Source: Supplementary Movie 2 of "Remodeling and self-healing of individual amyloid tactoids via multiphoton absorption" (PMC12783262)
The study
The authors make liquid crystalline droplets (tactoids) from shortened amyloid fibrils of β-lactoglobulin, a milk protein, in water at pH 2. No cells are involved. They use a focused femtosecond infrared laser (about 810 nm), absorbed by the fibrils through a multiphoton process, to heat chosen regions inside single droplets, and test how this alters droplet order and shape.

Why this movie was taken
It follows one cholesteric tactoid after a selected disk-shaped area at its centre was exposed to the laser to make a local isotropic (disordered) region. Imaging is polarized light microscopy under crossed polarizers, greyscale, single panel, no fluorescent label. Stripes are the cholesteric bands; one band is half a turn of fibril orientation. Isotropic material looks dark, both in the exposed area and outside droplets. The movie opens with a title card. A clock is printed lower left (last frame 05:42, apparently min:s); switching from laser to imaging takes about 7–10 s. Scale bar 25 µm.

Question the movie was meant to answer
What happens over time to the size, shape and orientation of the laser-exposed region, and to the bands around it?

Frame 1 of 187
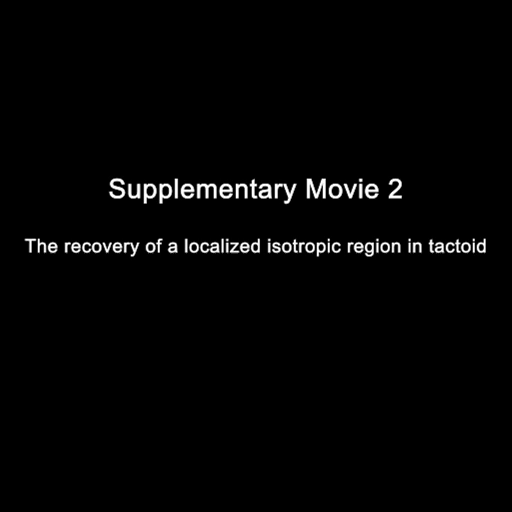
The system is a droplet of ordered protein rods. β-lactoglobulin, unfolded and assembled at pH 2, forms stiff, positively charged, chiral amyloid fibrils. Once they are cut short and concentrated enough, such rods are known to separate from a dilute isotropic solution into tactoids, because aligning costs orientational entropy but frees more room for each rod to move. In a cholesteric tactoid, fibril chirality also makes the alignment direction rotate steadily along an axis, and each half turn gives one band between crossed polarizers. Droplet shape and band layout reflect a balance between interfacial tension, fibril anchoring at the surface, and the elastic cost of bending and twisting the fibril field.

The experiment removes order from a disk at the droplet's centre by laser heating, then asks how the surrounding cholesteric responds. If the fibrils survive, they could realign or be replenished from neighbouring material; if heating broke or depleted them, recovery should probably be slower or incomplete. Surrounding elasticity could also reshape the disk along the bands.

This frame is only the title card, so the tactoid's state cannot yet be judged. The title announces "recovery", but how far and by what route order returns remains for the coming frames to show.

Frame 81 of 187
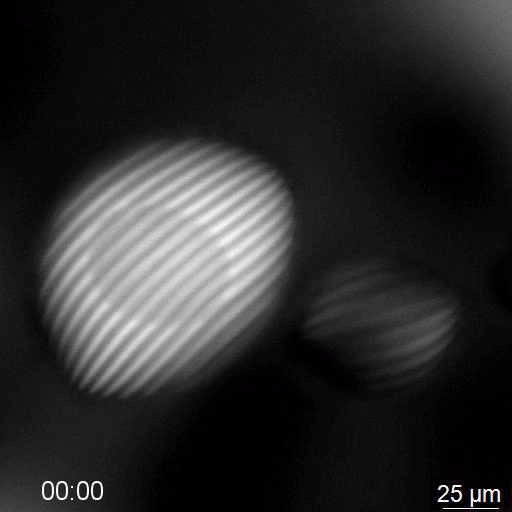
At the start of the clock, the tactoid probably already holds its laser-disordered disk. A central area about 53 µm wide along the bands has a definite rim, where bright bands on both sides stop or drop in contrast; a smooth change in tilt or thickness would not be expected to end so abruptly. Imaging resumes some 7–10 s after the laser, so a disk of this kind should be present in the first image, and no frame shows the droplet before exposure.

Bands still cross the disk, pale and weak. The disorder therefore probably spans only part of the droplet's depth, with ordered fibrils above or below it still twisting in register with the surroundings.

Around the disk the cholesteric is intact: bands lie 6.7–7.1 µm apart, so a full turn takes about 14 µm, and they bow near the edges, as expected if fibrils align with the curved surface. The droplet is about 117 by 93 µm, longest along its bands. A smaller, dimmer neighbour has bands curving toward its tips. This regular twist is the elastic setting in which the disk must recover or change shape.

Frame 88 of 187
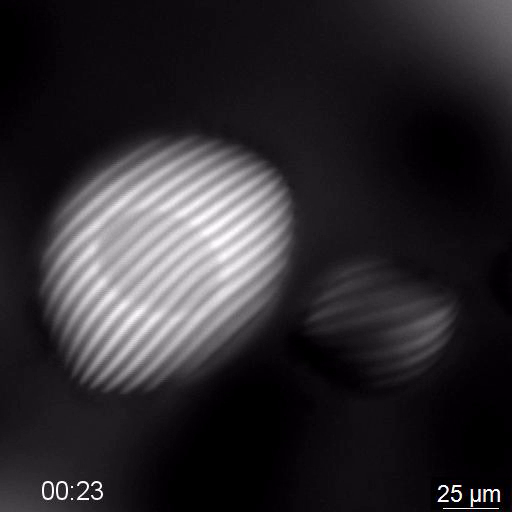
The ordered surroundings are closing on the exposed disk. From 0 to 23 s the rim where bright bands stop moves inward from both sides, taking the disk from about 53 to 43 µm wide along the bands, far more than the droplet's slight drift. Across the bands it shrinks much less. The disk stays grey rather than dark, consistent with disorder through only part of the depth.

Heat should leave a region this small within milliseconds to about a second, so cooling probably does not set this pace. Slower fibril transport, flow and reconnection of bands are more likely; in other amyloid tactoids, structural relaxation after stretching takes tens to hundreds of seconds (PMC9120485).

Bands inside the disk become clearer, except on one flank where they are faintest. Some of that may be optical settling, because the unconnected neighbour's bands also gain a little contrast. The rim's advance cannot be explained that way.

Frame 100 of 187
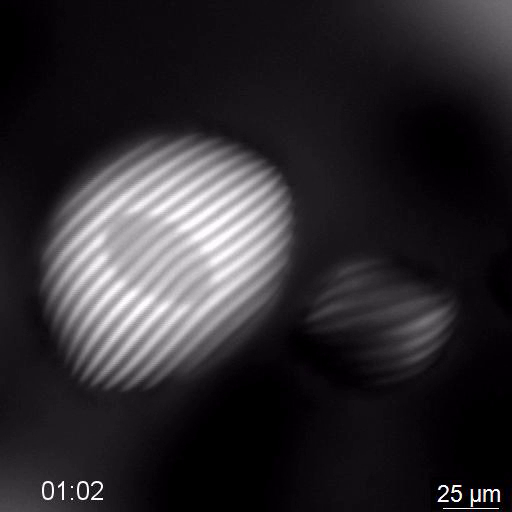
The cholesteric keeps advancing into the exposed area from its rim, and mainly along its own layers. The bright band tips facing each other across the patch move closer, so its width along the bands falls steadily from about 43 to 33 µm. Its extent across the bands shrinks far less, to about 50 µm, leaving an oval elongated along the twist axis. Existing layers can probably lengthen at their open ends, whereas closing the region across the layers means fitting in whole half-turns of twist, which is slower. Flow that gathers a flat disordered disk into a more compact body could produce the same narrowing.

The faint bands inside stop gaining contrast at about 40 s and begin to fade, especially on the flank where the patch is now nearly uniform grey, while surrounding bands gain contrast. Order is therefore not returning throughout the interior; the change comes from a moving rim. The remaining faint bands bend as they cross, perhaps strained ordered layers above or below the disordered core. The droplet outline hardly changes. The neighbour's bands gain a little more contrast, so part of the contrast change may be shared, but the narrowing is local.

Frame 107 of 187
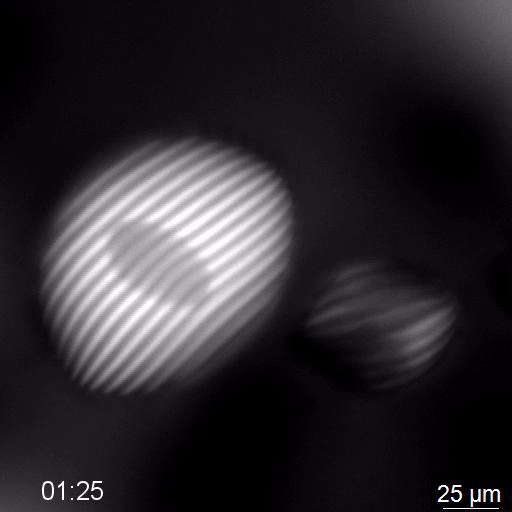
The cholesteric keeps closing on the exposed area from its two sides, but more slowly, narrowing it along the bands from about 33 to 29 µm in 23 s, a little over half the earlier rate. Its length along the twist axis stays near 50 µm, so it is becoming more elongated, with facing rims that run nearly straight across many band tips. That supports layers lengthening at their open ends more readily than the region closes across them.

Inside, the faint bands fade into more uniform grey, losing over a third of their contrast while those just outside stay bright. This makes me less sure that the narrowing measures only recovery: a shallow isotropic disk could be drawing in laterally while thickening through the droplet's depth, as interfacial tension and cholesteric elasticity squeeze it into a compact inclusion. That would leave less ordered material above and below to produce bands. A single view cannot separate this redistribution from true loss of isotropic volume. The outer bands keep their spacing, so the twist there is barely disturbed.

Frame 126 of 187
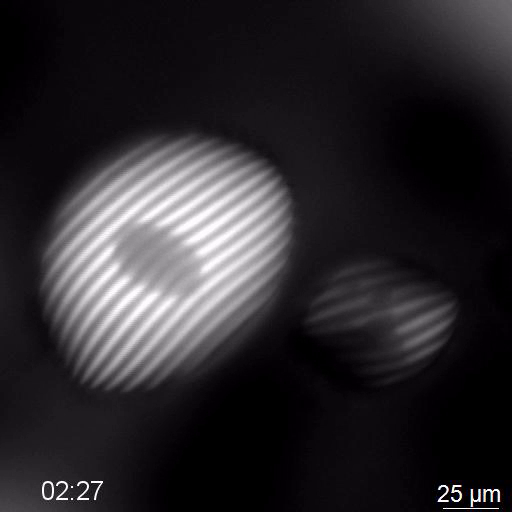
The isotropic inclusion has changed its direction of contraction. It now loses length along the twist axis, from about 50 to 42 µm in 62 s, a little more than one band spacing, while its width along the bands falls by only 1–3 µm and has almost stopped changing. Its aspect ratio therefore drops, and the oval begins to shorten. Bands at its ends are probably reconnecting across it where it is thinnest. Its long axis still lies within about 15° of the twist axis, probably left over from the fast early advance along the layers.

The interior becomes darker relative to the surrounding cholesteric, and its faint bands weaken. Fibrils reordering above or below should strengthen banding there, so this favours the inclusion thickening through the droplet's depth as tension and elasticity make it compact. Order returning as fibrils diffuse in could also account for part of the loss in area; volume remains unmeasured.

Outer bands keep their spacing. The neighbour's bands become straighter and clearer, and some now end abruptly at dark gaps in its middle, so it has changes of its own and is not a static comparison.

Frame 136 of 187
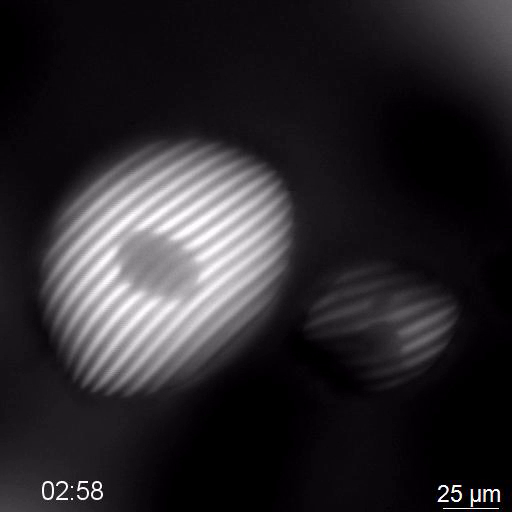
The isotropic inclusion keeps shortening toward a round shape. Over 31 s its extent along the twist axis falls from roughly 42 to 37 µm and its tapered ends become blunter, while its width along the bands holds at about 26 µm or increases slightly. The cholesteric is probably reconnecting layers at those ends, where the gap between facing tips is shortest, and interfacial tension rounds off what remains. My view that layers close the region mainly by lengthening at its sides held only early; change at the ends now dominates.

The rim looks cleaner, the core darkens and the last faint bands inside continue to fade, consistent with the inclusion becoming compact in depth. The remaining elongation is probably not an equilibrium shape: fibrils that lie flat on an interface would favour stretching along the bands, as in the surrounding droplet, rather than along the twist axis. Surrounding bands keep their spacing and simply stop at the rim, so distortion stays local. The neighbour shows no clear change.

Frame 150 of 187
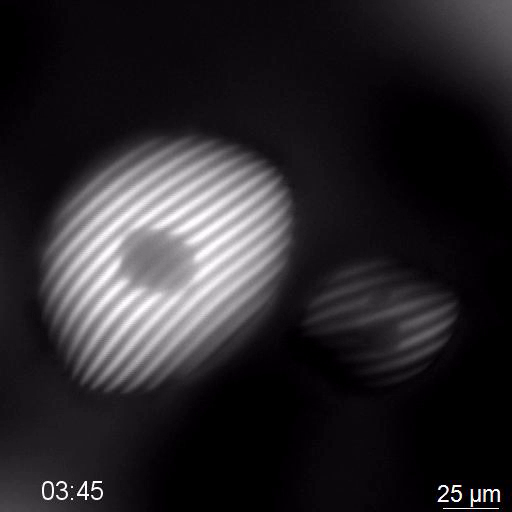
The isotropic inclusion is still rounding up, mainly by losing length along the twist axis. Over 47 s that extent falls from about 37 to 32 µm, while the width along the bands creeps up by about 1 µm to 27 µm, bringing the ratio of its axes from about 1.5 to 1.25. Most of the loss is at the end where the rim was paler and less sharp: bright bands now push further in there, so cholesteric layers have probably rejoined across a thin part of the inclusion. Interfacial tension would drive this, drawing liquid from the ends into the sides and depth.

The core darkens a little relative to its surroundings, in keeping with thickening in depth, but faint bands persist, so ordered fibrils probably remain above or below it. Some shrinkage could equally be fibrils diffusing back in.

The surrounding bands keep their spacing. In the neighbour, one middle band becomes more continuous while dark gaps beside it stay, so it is rearranging defects or disordered pockets of its own, of unknown origin, and is a poor static control.

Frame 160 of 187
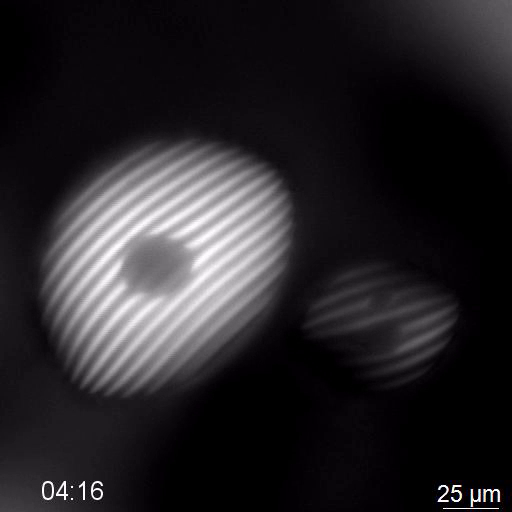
The isotropic inclusion is now nearly round. Over 31 s its extent along the twist axis falls from about 32 to 28–29 µm while its width along the bands rises slightly, to about 28 µm, so the two are equal within the uncertainty of the soft rim and the elongation along the twist axis has gone. The loss is clearest at the end that was pale and angular, where a bright band now runs past almost unbroken. Cholesteric layers have probably rejoined across a thin wedge there, with interfacial tension pulling the remaining liquid into a compact body.

The core is darker relative to its surroundings and its faint bands have nearly vanished, so less ordered material probably lies above and below it. That strengthens the case for thickening in depth, although fibrils diffusing back could account for some of the lateral shrinkage.

The earlier oval was therefore a transient left by the fast narrowing, not a shape held by twist elasticity. Outer bands keep their spacing. The neighbour still has dark gaps interrupting its bands, so it is not clearly healing.

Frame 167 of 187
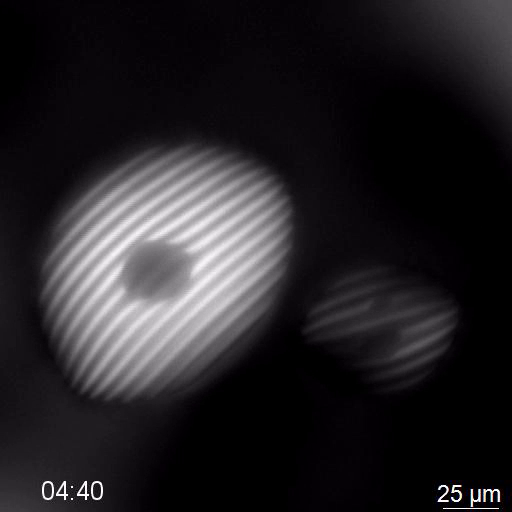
The isotropic inclusion passes through its round shape and begins to elongate the other way, along the bands. Over 24 s its extent along the twist axis slips from about 28 to 27 µm while its width along the bands reaches about 29 µm. Each change is close to the uncertainty of its soft rim, but both continue earlier trends, and its weak long axis now leans toward the bands. Relaxation has slowed without stopping, as expected when most of the excess interface is gone.

This direction makes physical sense. If fibrils lie flat against the pocket's surface, the cholesteric bends least around a body drawn out along the layers, so anchoring and elasticity should favour a spindle lying that way. Layers still end abruptly at its sides, where a small corner is forming, and keep their spacing beside it.

Faint oblique stripes are discernible again inside the core, parallel to the surrounding bands. Ordered fibrils thus probably still lie above or below it, so the near-loss of stripes I noted last time was weaker evidence for thickening in depth than I suggested; a small shift in focus could also explain this. The neighbour keeps its interrupted bands.

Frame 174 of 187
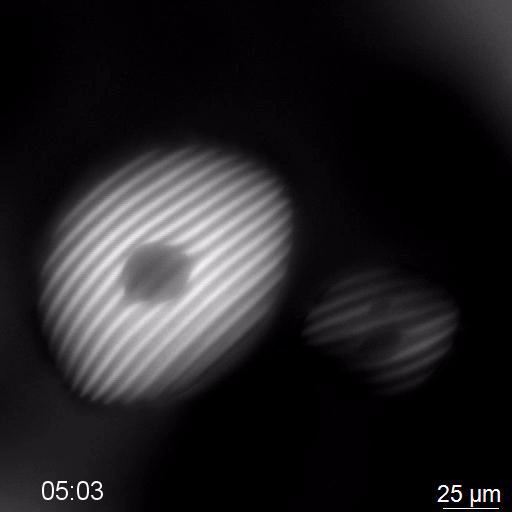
The isotropic inclusion keeps changing slowly toward a shape stretched along the bands. Over these 23 s its extent along the twist axis falls a little further, to about 26–27 µm, while its width along the bands edges up to nearly 30 µm, so the long axis now lies closer to the bands than to the twist axis. Each step is small, but all measures drift the same way, so this is a slowing relaxation and not a pause. Corners along the bands, where layers end at the rim, are becoming more distinct, as surface anchoring of the surrounding fibrils would favour.

Persistence well after any heat has gone suggests that the disk is not simply cholesteric waiting to realign. It may hold a dilute or more fragmented fibril suspension that coexists with the ordered phase, as isotropic inclusions ("negative tactoids") do in other rod suspensions. Such a pocket can change shape quickly, but would vanish only by slow fibril exchange or by leaving the droplet.

Faint stripes still cross the core, consistent with ordered fibrils above or below it. Surrounding layers and the neighbour do not visibly change.

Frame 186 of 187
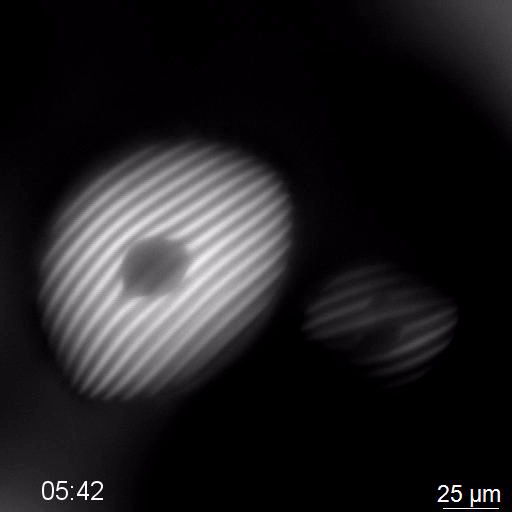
The isotropic inclusion persists to the end as a short spindle lying along the bands, about 30 µm long and 25 µm across, having drifted only with the whole droplet. In the last 39 s it loses a further 1–2 µm along the twist axis while its length along the bands holds, so its long axis is now within about 10° of the bands, at a right angle to that of the early oval. Small pointed corners extend along the bands where layers end at the rim. On one side across the twist axis, a neighbouring band encroaches and the rim turns paler, so a layer is probably rejoining over a thin wedge.

This shape is what an isotropic pocket in an ordered fluid, a negative tactoid, should adopt: interfacial tension keeps it compact, while fibrils lying flat on its surface, and the cost of bending the layers around it, draw it out along them. My earlier idea that twist elasticity could hold it stretched along the twist axis does not fit.

The layers at its two sides are displaced outward by only about 1 µm, and spacing elsewhere is unchanged. Over 05:42 the exposed area went from a broad, faint patch to a compact, sharp-edged pocket. Order has not fully returned, and without depth information, redistribution and true shrinkage cannot be separated.

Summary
Β-lactoglobulin amyloid fibrils, being stiff, crowded and chiral, align into a cholesteric whose orientation makes a half turn every 7 µm or so. At 00:00 the tactoid probably already held the laser-disordered disk, a faint patch about 53 µm wide through which bands still showed. From 00:00 to 01:25, facing band tips advanced along the layers and narrowed it to about 29 µm, while it stayed near 50 µm along the twist axis. Narrowing then almost stopped, and the oval instead lost length along the twist axis, to about 42 µm at 02:27 and 28 µm at 04:16, when it was nearly round. Its core darkened and its width along the bands crept up by a few micrometres. The same slow trend continued to 05:42, leaving a short, pointed spindle about 30 µm long, lying along the bands, and 25 µm across. Interfacial tension, fibril anchoring at the surface and cholesteric elasticity probably drove this reshaping, with fibril exchange a possible contributor. Elsewhere, layers kept their spacing.

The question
The movie answers well for projected size, shape and orientation. The exposed region shrinks in projection, quickly and then slowly, without disappearing. It goes from a broad patch to an oval with its long axis near the twist axis (frames 100, 126), through a round shape at about 04:16 (frame 160), to a spindle along the bands (frame 186), so its orientation turns by nearly 90° by changing shape, not by rotating bodily. The movie's caption calls the relaxed state a negative bipolar tactoid, which fits. Bands stop at the pocket's pointed sides, faint bands inside fade, and those at its ends along the twist axis become continuous and are pushed outward only about 1 µm. Lost volume is not shown: a final body of 30 by 25 by 25 µm would hold as much as the patch at 01:02 if that were about 8 µm thick. No frame clearly precedes exposure.

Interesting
First, the pocket outlasts any heat by minutes, so it may contain broken or depleted fibrils, or simply be an isotropic phase that coexists with the cholesteric. I am unsure which: in the companion Supplementary Movie 3, bands formed inside a similar exposed region and it became banded again, so exposure need not destroy the fibrils' ability to order. Labelled fibrils, fluorescence recovery in the pocket, and fibril lengths measured after bulk exposure would test this; depth-resolved imaging would separate reshaping from loss.

Second, closure is direction-dependent: fast along layers for about 85 s, then slower across them, until the long axis has swapped direction. The swap is clear; that the first stage is layer growth or flow, and the second is driven by anchoring, is a guess. Nematic droplets without twist, or droplets with a different pitch, could be compared: if anchoring sets the end state, the final pocket should still lie along the fibrils.

Third, the smaller neighbour's bands straighten, and dark gaps where bands end abruptly appear in its middle by about 02:27 and persist. These could be isotropic pockets, an earlier exposure, or defects; I am unsure which. Filming unexposed droplets through focus, and rotating the polarizers, would distinguish lost order from local fibril orientation.

